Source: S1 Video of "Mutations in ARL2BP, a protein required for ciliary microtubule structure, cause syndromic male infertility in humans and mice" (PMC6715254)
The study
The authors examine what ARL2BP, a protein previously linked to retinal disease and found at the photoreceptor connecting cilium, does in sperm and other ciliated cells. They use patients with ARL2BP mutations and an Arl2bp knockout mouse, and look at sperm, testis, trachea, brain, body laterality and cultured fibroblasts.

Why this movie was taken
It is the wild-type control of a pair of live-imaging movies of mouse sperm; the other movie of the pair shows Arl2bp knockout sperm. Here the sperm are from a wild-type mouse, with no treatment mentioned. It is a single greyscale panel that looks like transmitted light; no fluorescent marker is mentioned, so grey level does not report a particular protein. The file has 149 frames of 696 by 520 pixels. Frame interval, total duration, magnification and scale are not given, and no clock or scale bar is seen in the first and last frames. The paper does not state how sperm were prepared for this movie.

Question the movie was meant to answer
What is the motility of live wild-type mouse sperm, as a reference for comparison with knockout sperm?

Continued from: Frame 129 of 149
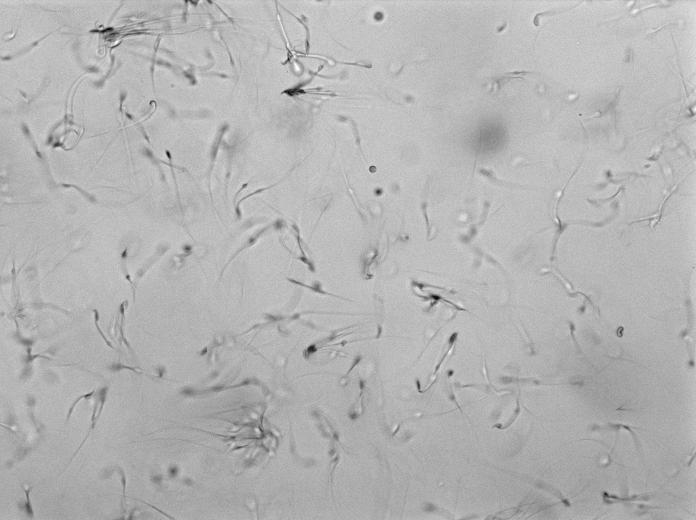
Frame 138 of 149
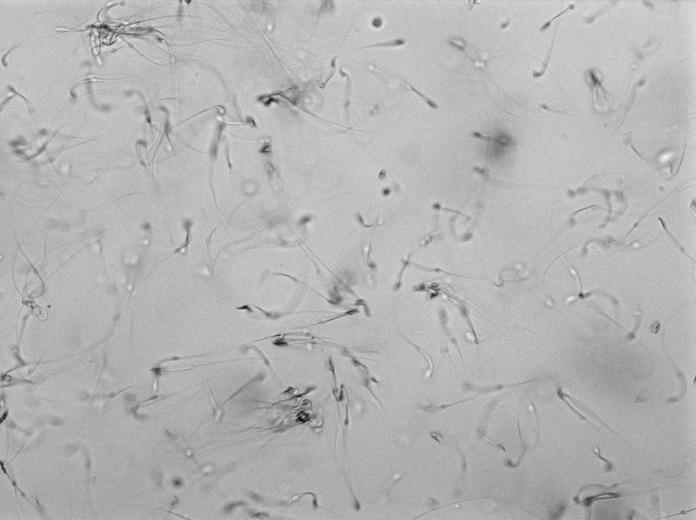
The wild-type groups keep swimming, and the middle group shows that looped tails need not halt it. After hovering at first, its heads resume moving left even as the tails fold into wide loops, before opening again into a sheaf. Its stall was therefore temporary. Above it, a small group unfolds arched tails and swims down and rightward, heads first, reaching the middle group's tails. The large lower-left clump climbs steadily up and right. These opposing courses favour self-propulsion over shared flow.

The heads-down group below the central round bodies blurs, then shifts down and left, so it no longer holds station. The two bodies stop rising and mainly slip right, which fits, without proving, my idea that its flagella had pushed them.

Near the upper centre, the left-swimming group pauses where the descending clump overlaps it, then moves on; attachment is unresolved. Nearby, one straight-tailed sperm stays almost still and is probably inactive or stuck. Overall motility shows no decline.

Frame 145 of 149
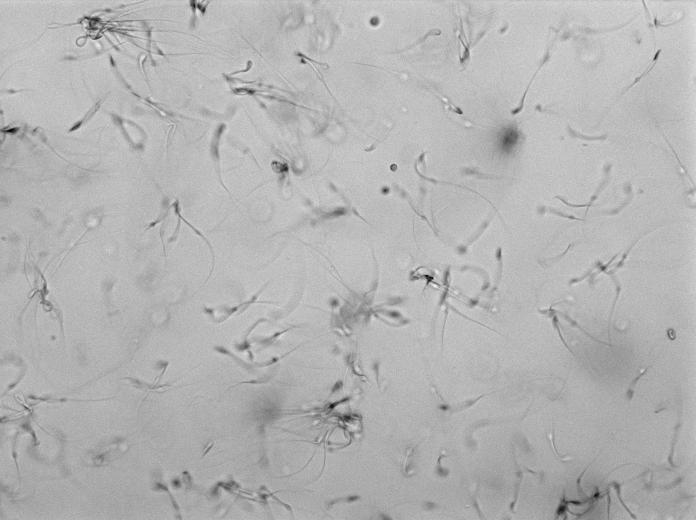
The wild-type groups are still swimming, and the meeting near the upper centre ends in separation: the left-swimming group moves on left and slightly up, while a small cluster just below keeps descending. Any adhesion between them was weak or brief.

The middle group gains ground leftward throughout, first trailing a long sheaf and then with tails spread among several divergent heads, so its members may be loosening. The small group that reached its tails stalls there and splays rightward. The large lower-left clump still moves right but stops climbing and slows late, despite trailing tails.

Of the two central round bodies, one rises to the right while its partner stays put, again favouring local stirring. The straight-tailed sperm beside the upper groups barely moves or bends, supporting inactivity or sticking. Another dark mass at the lower edge, well to the right of the one that entered there earlier, resolves into a probable sperm clump with radiating tails. Free cells remain untrackable, and motility shows no overall decline.

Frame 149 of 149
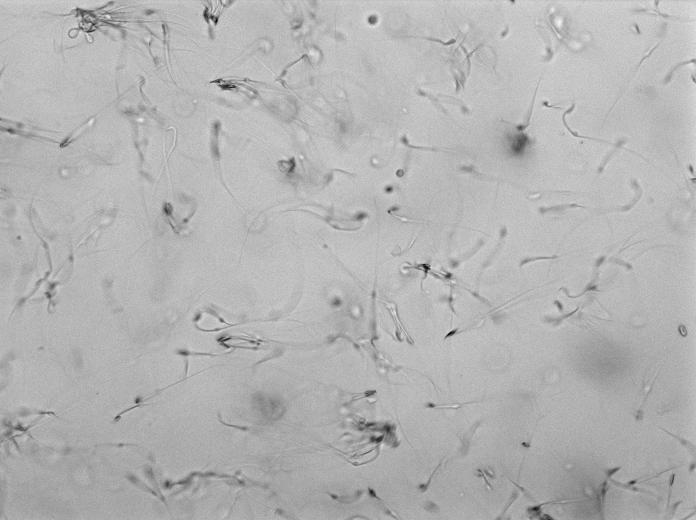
The wild-type sperm are still beating and swimming as the recording ends. The large lower-left clump advances right and now slightly down, tails mostly trailing, so its late slowing was temporary. A few round bodies also slip right, but less, so drift cannot supply all its travel. The middle group, above and behind it, swims the other way as its splayed tails draw into parallel loops, and a few sperm beside it have moved ahead of it, so some members probably were loosening. The clump to the right of the middle group only reshapes in place, probably with opposing thrusts.

Near the centre, a blurred cluster fades as a few sperm travel down and right from beside it, heads first. They may have broken free, but the cluster could simply be leaving focus. The straight-tailed sperm still hardly bends.

As a reference, the movie shows sustained, vigorous motility in most wild-type sperm, with a few probably inactive or stuck cells. Without a time base or scale, and with sparse frames, it gives no swimming speed, beat frequency or motile fraction.

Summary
Mouse sperm swim by bending a single flagellum; in mammalian sperm generally, dynein-driven microtubule sliding produces those bends. From frame 1 the wild-type cells had long flagella, some free and some in clumps with heads together. By frame 6 they were beating, and most free sperm moved too far between frames to follow.

Clumps showed how individual thrusts combine. The large central clump crept heads first from the start, several other groups swam heads first on divergent courses (frames 16–27), and others reshaped in place, probably because opposing thrusts cancelled. Tails cycled between looped baskets and trailing sheaves. Surges often came with alignment (frames 57–85), but some groups advanced while looped (frames 62, 85, 138) and others slowed in a drawn-out sheaf (frames 71, 98, 115). Groups met, overlapped and mostly separated (frames 50–71, 107–115, 138–145). Round bodies drifted locally, mostly less than the swimming groups or in other directions, so flow cannot explain the travel overall. A few sperm barely bent (frames 107–149), and one blurred, curved, sperm-like form never moved. The share of sperm-bearing image that changed between consecutive frames stayed at about 62% in each third of the movie, so motility did not decline by frame 149. With no frame interval given, times are frame numbers only.

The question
Wild-type sperm are vigorously motile: most visible flagella beat, many free cells change position strongly, and groups travel heads first throughout. Frames 6–27 establish this, frames 44–50 separate group swimming from drift, and frames 138–149 show that it persists. A few cells, seen at frames 107 and 138–149, are probably inactive or stuck.

The movie answers the question partly. It is clear as a qualitative reference, but without a time base or scale, and with cells leaving focus and free sperm untrackable, it gives no speed, beat frequency, bend direction or motile fraction. By itself it says nothing about ARL2BP. In the companion knockout movie, which has the same number of frames, sperm with short or abnormal tails lie among round cells and hardly move, and the same measure of change is about 0.1%. That contrast is far larger than anything clumping could produce, but the two samples differ in density, clumping and round cells, so it does not by itself separate failure to build a tail from failure to beat it.

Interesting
1. Clumps often surge when tails align and stall when they loop. Alignment may let thrusts add up, or faster swimming may straighten the tails. The association is only suggestive, because loops also accompanied fast travel and sheaves accompanied stalls, sometimes on contact with another group; the cause is unsure. High-speed imaging of single clumps, correlating tail order with velocity and testing which changes first, would help.

2. Tails packed in one group lay as parallel S-curves (frame 62), suggesting mechanical or hydrodynamic coupling of their beats. In other work, flagella of two to four sperm joined by their heads can synchronise (cited in PMC9535079). Confidence is low here, because one interval cannot show lasting synchrony. Measuring flagellar phase at high frame rate, at different spacings and fluid viscosities, would test it.

3. Clumps persist, yet meeting groups usually part, so heads within clumps may adhere more strongly than tails that touch in passing. Separation is fairly sure in several cases, but some groups may have crossed at different depths, and the adhesion difference is a guess. Three-dimensional tracking would identify true contacts; gentle shear or altered medium could then compare bond strength.

